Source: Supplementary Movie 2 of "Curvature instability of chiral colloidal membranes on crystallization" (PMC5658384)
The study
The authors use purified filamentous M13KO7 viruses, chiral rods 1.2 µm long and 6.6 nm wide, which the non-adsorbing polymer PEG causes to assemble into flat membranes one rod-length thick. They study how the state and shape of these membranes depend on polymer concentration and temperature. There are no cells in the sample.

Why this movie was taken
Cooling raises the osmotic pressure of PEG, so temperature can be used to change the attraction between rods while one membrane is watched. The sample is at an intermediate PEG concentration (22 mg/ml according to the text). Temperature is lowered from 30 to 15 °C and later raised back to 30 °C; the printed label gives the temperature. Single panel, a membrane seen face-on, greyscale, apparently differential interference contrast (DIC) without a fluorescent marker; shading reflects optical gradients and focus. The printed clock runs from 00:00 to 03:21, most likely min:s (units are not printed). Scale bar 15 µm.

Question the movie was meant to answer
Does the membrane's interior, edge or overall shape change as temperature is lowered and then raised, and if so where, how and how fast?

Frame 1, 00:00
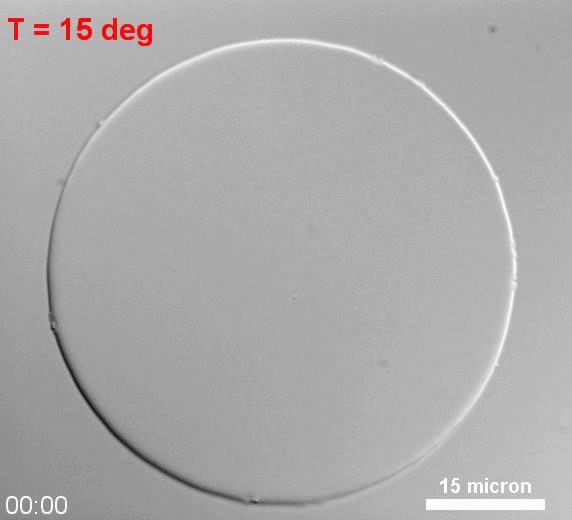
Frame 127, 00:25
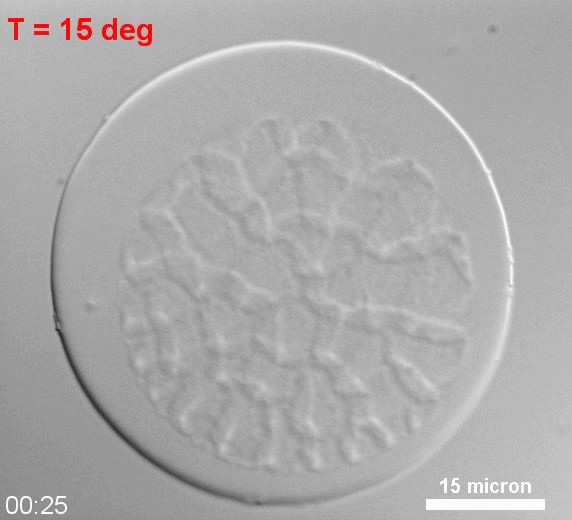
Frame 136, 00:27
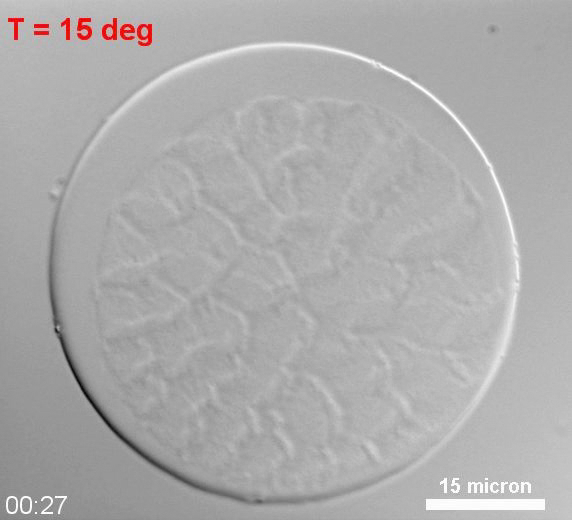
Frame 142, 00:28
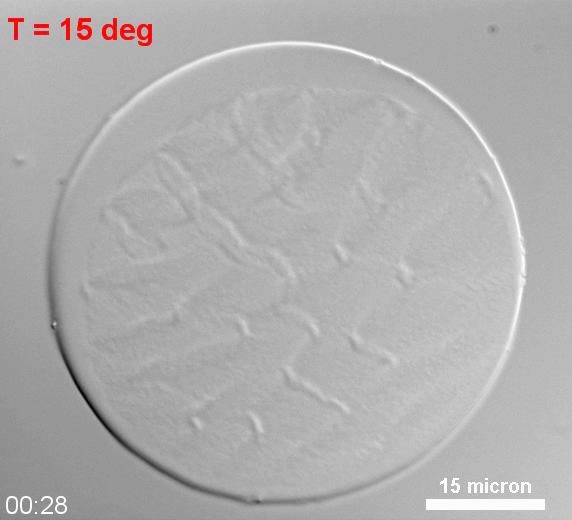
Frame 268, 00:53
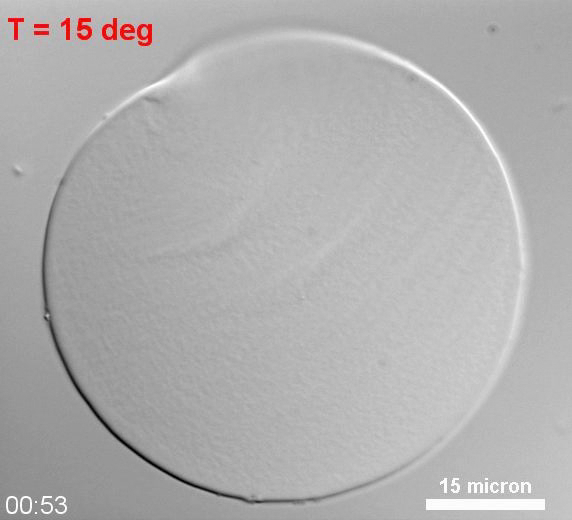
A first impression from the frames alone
The ordered sheet covers more face-on area than the fluid, although stronger PEG pressure should pack the rods closer. The disc narrows by about 1% while the ridged domain grows inside the fluid. It then widens from about 57.8 to 59.4 µm as the relief flattens, stays near 60 µm, and returns to about 59 µm after melting. Compression and freezing would normally shrink a sheet with a fixed number of rods. Any remaining relief hides area, so the true solid area would be larger still. Rod tilt is one explanation: tilting rods through about 14° would widen a fixed-density sheet by about 3% in area and thin it. That would mean a tilted, perhaps smectic-C-like or twisted, lattice. Rim blur, slow gain of rods, or a different edge structure could mimic part of the change.

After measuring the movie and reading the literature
Virus-rod sheet widens and brightens when frozen
In two of three measurable sheets of chiral virus rods, freezing widened the sheet by several percent in area instead of shrinking it, while its interior changed brightness in step, which would fit rods leaning over together, although the lean itself was not measured.

What could not be tested comes first: rod tilt, sheet thickness and rod spacing were not measured, and one of three measurable chiral membranes shows no net gain.

A sheet of parallel virus rods should pack more tightly when it freezes. The paper's X-ray spacing falls from 11.74 to 10.03 nm, at different PEG concentrations. Yet this sheet widens. It is 58.45 µm across as a fluid, narrows to about 57.9 µm while a ridged crystal grows, then reaches 59.4 µm within about 3 s: 3.3% more area than the fluid and about 5% more than the minimum. Melting undoes it. A second contour method agrees. The interior itself stretches, by about 9% in area; a synthetic 2.01% stretch reads 2.00%, and the interior contracts on melting. Ridge flattening is part of this, but cannot alone carry a sheet past its flat fluid size.

In the same seconds the interior brightens across the crystal, and loses this on melting. Brightness and area rise together here and in Movie 4, where the shift is darker, though both also follow how much has converted. In Movies 5 and 6 neighbouring grains shift in opposite directions, and a ridged nucleus away from the rim averages near zero. A grain-wide shift is present in four of four chiral freezing membranes, counting this one.

The area gain is in two of three: this membrane and Movie 4 (+4 to 6%). Movie 5 ends unchanged beside a tall ridge. Movie 10, nearly achiral, shrinks by 0.7% in diameter, but its interior also shows a weak brightness pattern, so it is not a clean control. Movie 9 shows no excess and measured poorly. During melting, brightness still rises as area starts to fall.

The reading that fits most is a collective lean of the rods, about 15-20° from area alone. It is an inference: in polarised-light DIC an even plate should brighten only if it becomes birefringent. A changed rim may add a little.

The paper draws crystal interiors upright (Fig. 1b), explains ridge loss as takeover by the rim-touching grain (Supplementary Fig. 7), and does not mention widening or brightness. The nearest other paper opened computes tilted hexagonal layers of charged rods. What is left as new is the area gain in two membranes and the grain-wide brightness shift. Polarised-light imaging with edge-on thickness during freezing would decide.

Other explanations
Release of area hidden in ridges: surely part of the +5% rise and of the 9% interior strain (ridge contrast falls together). It cannot by itself put the solid above the flat fluid. As sole cause 7%.
Different rim structure in the solid: shifts the edge only, would not dilate the interior; may add to the 0.5 µm radius change. 12%.
Focus and rim blur: the step occurs at f133-160 before strong defocus, in all rim definitions and in interior motion; late values (after about f640) are affected. 6%.
Gain of rods: too fast, and reverses to within 0.4-0.7% of the start in diameter. 2%.
Upright but less dense solid: against SAXS (11.74 to 10.03 nm, different PEG) and Movie 10. 4%.
Other or mixed causes: 14%.
Macroscopic saddle slope as source of brightness: expected near zero at the centre, where the shift is strong; it lowers face-on area, so cannot explain the gain. May shape the left-right gradient.
Temperature: printed 15 °C throughout the freezing step; the true sample temperature is not shown. Slow swelling at f500-800 is probably thermal, partly defocus.

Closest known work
PMC5658384 (source, opened): nearest. Same membranes; reports annealing by takeover of the rim-touching grain and a denser lattice. New here: the net area gain (2 of 3), the interior dilation, and the grain-wide brightness shift; its drawing of upright interiors (Fig. 1b) differs from the tilt reading.
PMC9933468 (opened): computed metastable hexagonal smectic-C-type layers of charged rods at high tilt; no depletant, no membrane, no experiment.
PMC4927585 (opened, keyword passages only): phage smectics and membranes; no tilted crystal monolayer in the passages returned.
PMC6804139 (abstract seen, not opened): 2D smectic C order in Langmuir monolayers.
Established knowledge: tilted condensed phases are familiar in molecular monolayers. Ten searches of the open set found no tilted crystalline colloidal membrane; much of this field lies outside that set.

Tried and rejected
Movie 9 segmentation lost parts of the rim. Watershed areas scatter by several percent in soft-edged frames (main, Movies 5 and 10) and are only a cross-check. Block strain before f125 follows front growth and is unused. Scale-bar auto-read of 135 px in a check was wrong; 119 px used. Brightness-based tilt angle dropped as evidence. The upper-left dent was bridged in the rim fit (about 0.3% of area by hand). Movie 10 as a clean brightness-free control was rejected after a check showed a weak sector pattern. Brightness-area correlation was not taken as causal.

